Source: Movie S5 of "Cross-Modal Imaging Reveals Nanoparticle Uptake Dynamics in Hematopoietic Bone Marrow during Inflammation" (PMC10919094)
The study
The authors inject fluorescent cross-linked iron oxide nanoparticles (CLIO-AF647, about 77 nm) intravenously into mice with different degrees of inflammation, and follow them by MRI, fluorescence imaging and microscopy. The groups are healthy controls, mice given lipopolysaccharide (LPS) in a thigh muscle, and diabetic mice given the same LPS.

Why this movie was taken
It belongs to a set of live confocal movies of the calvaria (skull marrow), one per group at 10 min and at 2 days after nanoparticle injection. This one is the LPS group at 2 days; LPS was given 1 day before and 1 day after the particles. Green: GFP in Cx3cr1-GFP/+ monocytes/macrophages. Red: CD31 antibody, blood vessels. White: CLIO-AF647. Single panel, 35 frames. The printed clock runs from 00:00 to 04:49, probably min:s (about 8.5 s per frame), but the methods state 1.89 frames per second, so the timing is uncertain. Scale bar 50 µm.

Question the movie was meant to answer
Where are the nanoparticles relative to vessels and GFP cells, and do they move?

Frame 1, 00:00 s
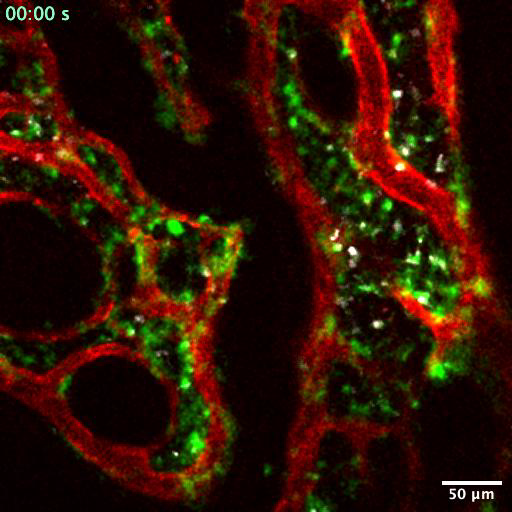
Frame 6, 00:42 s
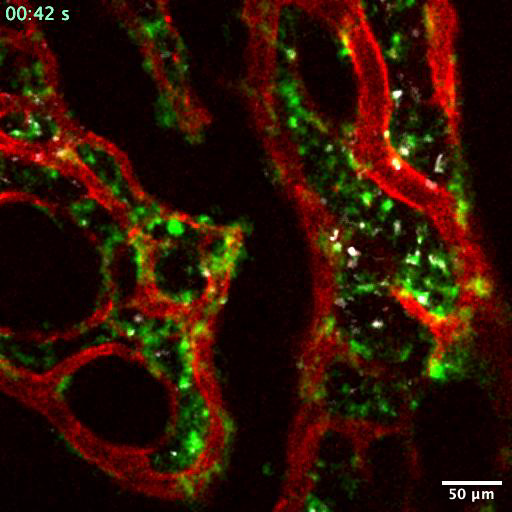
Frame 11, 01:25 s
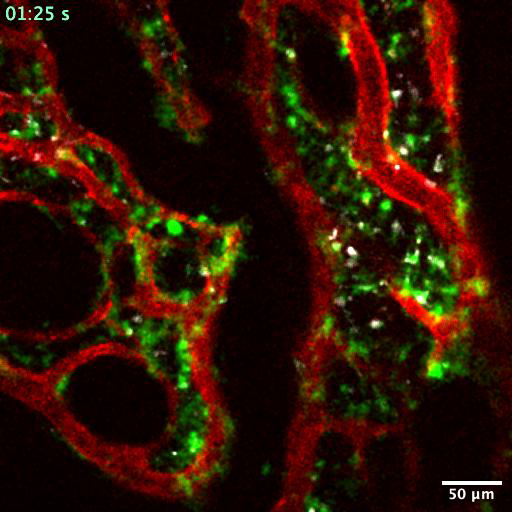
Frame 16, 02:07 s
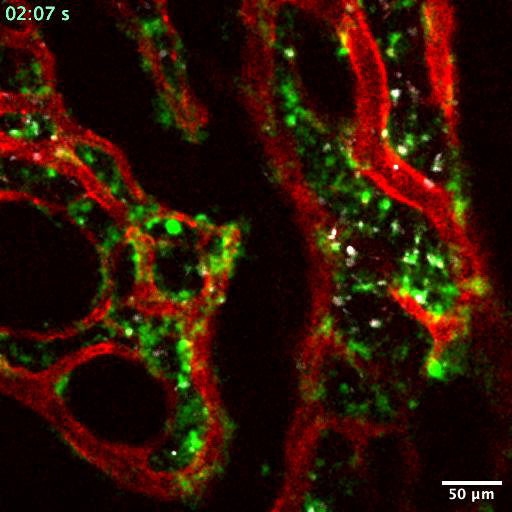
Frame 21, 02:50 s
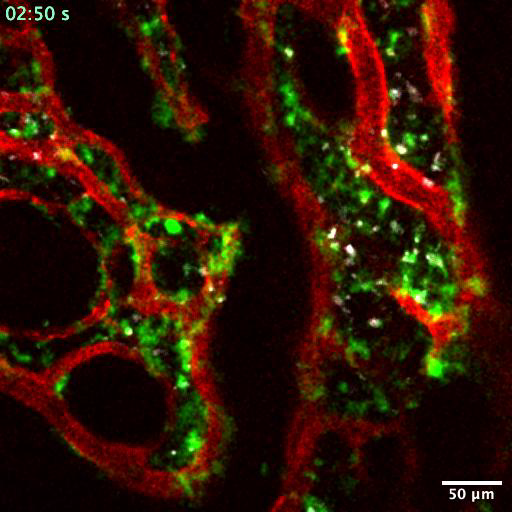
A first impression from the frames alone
A crawling loaded cell parts from a CLIO spot that stays behind: possible deposit or hand-over of particles. Seen: one bright CLIO/GFP body at frame 1 resolves by about frame 6 into a moving GFP+CLIO+ cell and a compact, GFP-poor CLIO spot. The spot then holds its place to the end. The notes read this as uncovering a pre-existing spot. Inference: the frames equally allow the cell to have left a CLIO-rich packet on the wall (membrane fragment, migrasome-like remnant or shed vesicle), or to have just fed from an endothelial store. Transfer between phagocyte and endothelium would explain how GFP-poor depots come to sit on vessel walls. The movie starts too late to show the spot without the cell, so the simple overlap explanation remains the default.

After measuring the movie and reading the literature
Crawling cell passes a nanoparticle spot already there
In one event in one movie, a nanoparticle-laden immune cell crawling along a skull-marrow vessel comes apart from a nanoparticle spot that is already in its final place in the first frame, so the movie gives no evidence that the cell dropped cargo there, although it starts too late to rule out an earlier drop.

The test that would settle the matter, a view of the wall before the cell arrived, does not exist in this movie. Within that limit, one event was measured, and it does not show a deposit.

A cell carrying nanoparticles moves along the wall of a large marrow vessel, and a small particle spot remains. They are one bright body in frame 1 and two by frames 5-7. The spot is compact and poor in GFP. The cell covers about 10.7 um in 85 s, roughly 7.5 um/min, in the range reported for patrolling monocytes.

Was the spot there before the cell left? I fitted a cell plus a spot to the CLIO signal. Frame 1 needs both, and the spot lies within 0.1 pixel of the place predicted from static neighbours, with amplitude 329 against 260-315 once alone. Cell-only simulations gave 6-42. Eleven of twelve frames favour two objects; frame 3, at full overlap, does not decide. With position held fixed, frames 2 and 4 give a lower amplitude, 180, so intensity there is uncertain. Position is firmer: the cell shifts about 5 pixels in frames 1-4 while the spot stays within about 0.9.

Geometry agrees. In frame 1 the GFP body is to the right of the spot; later it leaves to the upper left. The spot was ahead of the visible crawl, not trailing. As the cell fades in frames 10-13 its GFP and CLIO go together; I infer that it leaves focus.

Feeding cannot be excluded. The fitted spot falls from about 330 to 250 as the two part, but simulated overlap inflates the early values and blue clips in frames 2-4. The spot later rises by 21%, near the upper edge of other static spots.

The paper's Fig. 8D projection is this field and shows the spot with no loaded cell on it, but does not say whether it came first. Its time strip is frames 14-16, another cell. The passages read do not mention the event. None of five other movies gave a confirmed deposit, though two flagged births include one not inspected, and the scan cannot see a birth under a cell.

Particles on vessel walls and loaded crawlers are known; crawling monocytes pick up attached beads. What is left is one pass that leaves a spot largely in place, with contact, cause and origin untested.

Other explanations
1. Deposit during frames 1-13: about 2%. Needs a spot absent or rising early; it is present in frame 1 (319-329 against 6-42 for cell-only simulations) at its final position. The low fixed-position values in frames 2 and 4 are not a monotonic rise and are explained by fit trade-off (inference).
2. Deposit before frame 1, by this or another cell: about 6%. Cannot be tested here. The side from which this cell arrives disfavours it, but the cell already touches the spot in frame 1.
3. Feeding or partial uptake by the cell: about 3%. For: free-fit amplitude falls from about 330 to about 250 between frames 1-4 and 5-9. Against: simulated overlap inflates 260 to 277-310 in frames 1-4, and blue clips. Transfer below roughly a quarter of the spot is not measurable.
4. Drift, splice or compression artefact: about 1%. Neighbours drift together by about 1.5 px by the end of this window and frame differences are even, 6.4-6.8.

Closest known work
Nearest: PMC3898614 (opened). Crawling CX3CR1-high Ly6C-low monocytes take up 0.2 and 2 um beads attached to kidney capillary endothelium and carry them on, over 25 min in its Movie S7; crawling 10-16 um/min. Same: GFP crawler on a wall bearing particles. Different: there the beads are taken up; here the spot largely stays. Left as new: one pass, contact unproven, in marrow. PMC8485030 (opened): review of crawling over particle deposits; kidney about 9 um/min, lung after LPS 2.3 um/min or 0-1 um/min by mode. PMC10919094 (opened): the source. PMC7600949 (not opened, abstract): macrophage-to-cancer-cell nanoparticle transfer. PMC11251984 (not opened, abstract): neutrophil migrasomes. Five searches gave no report of a monocyte leaving nanoparticles on a marrow vessel wall; that is a short search.

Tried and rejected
Spot growth as sign of deposit: free fits in frames 1-4 are not lower than later, but position-fixed fits in frames 2 and 4 are (180), so only frame 1 is firm. Spot loss as sign of feeding: confounded by overlap bias and clipping. Late rise of the spot (1.21): at the upper edge of the 10-90% range of 43 spots (0.90-1.22; 86th percentile) and with the cell gone. Birth scan: blind to a spot under a cell. The STZ+LPS birth looked like an arriving cell. The aperture test of GFP and CLIO fading in the departing cell returned no output and could not be rerun; defocus is therefore inferred. The order of the Fig. 8D stack could not be determined. No tool calls remained for the final check.

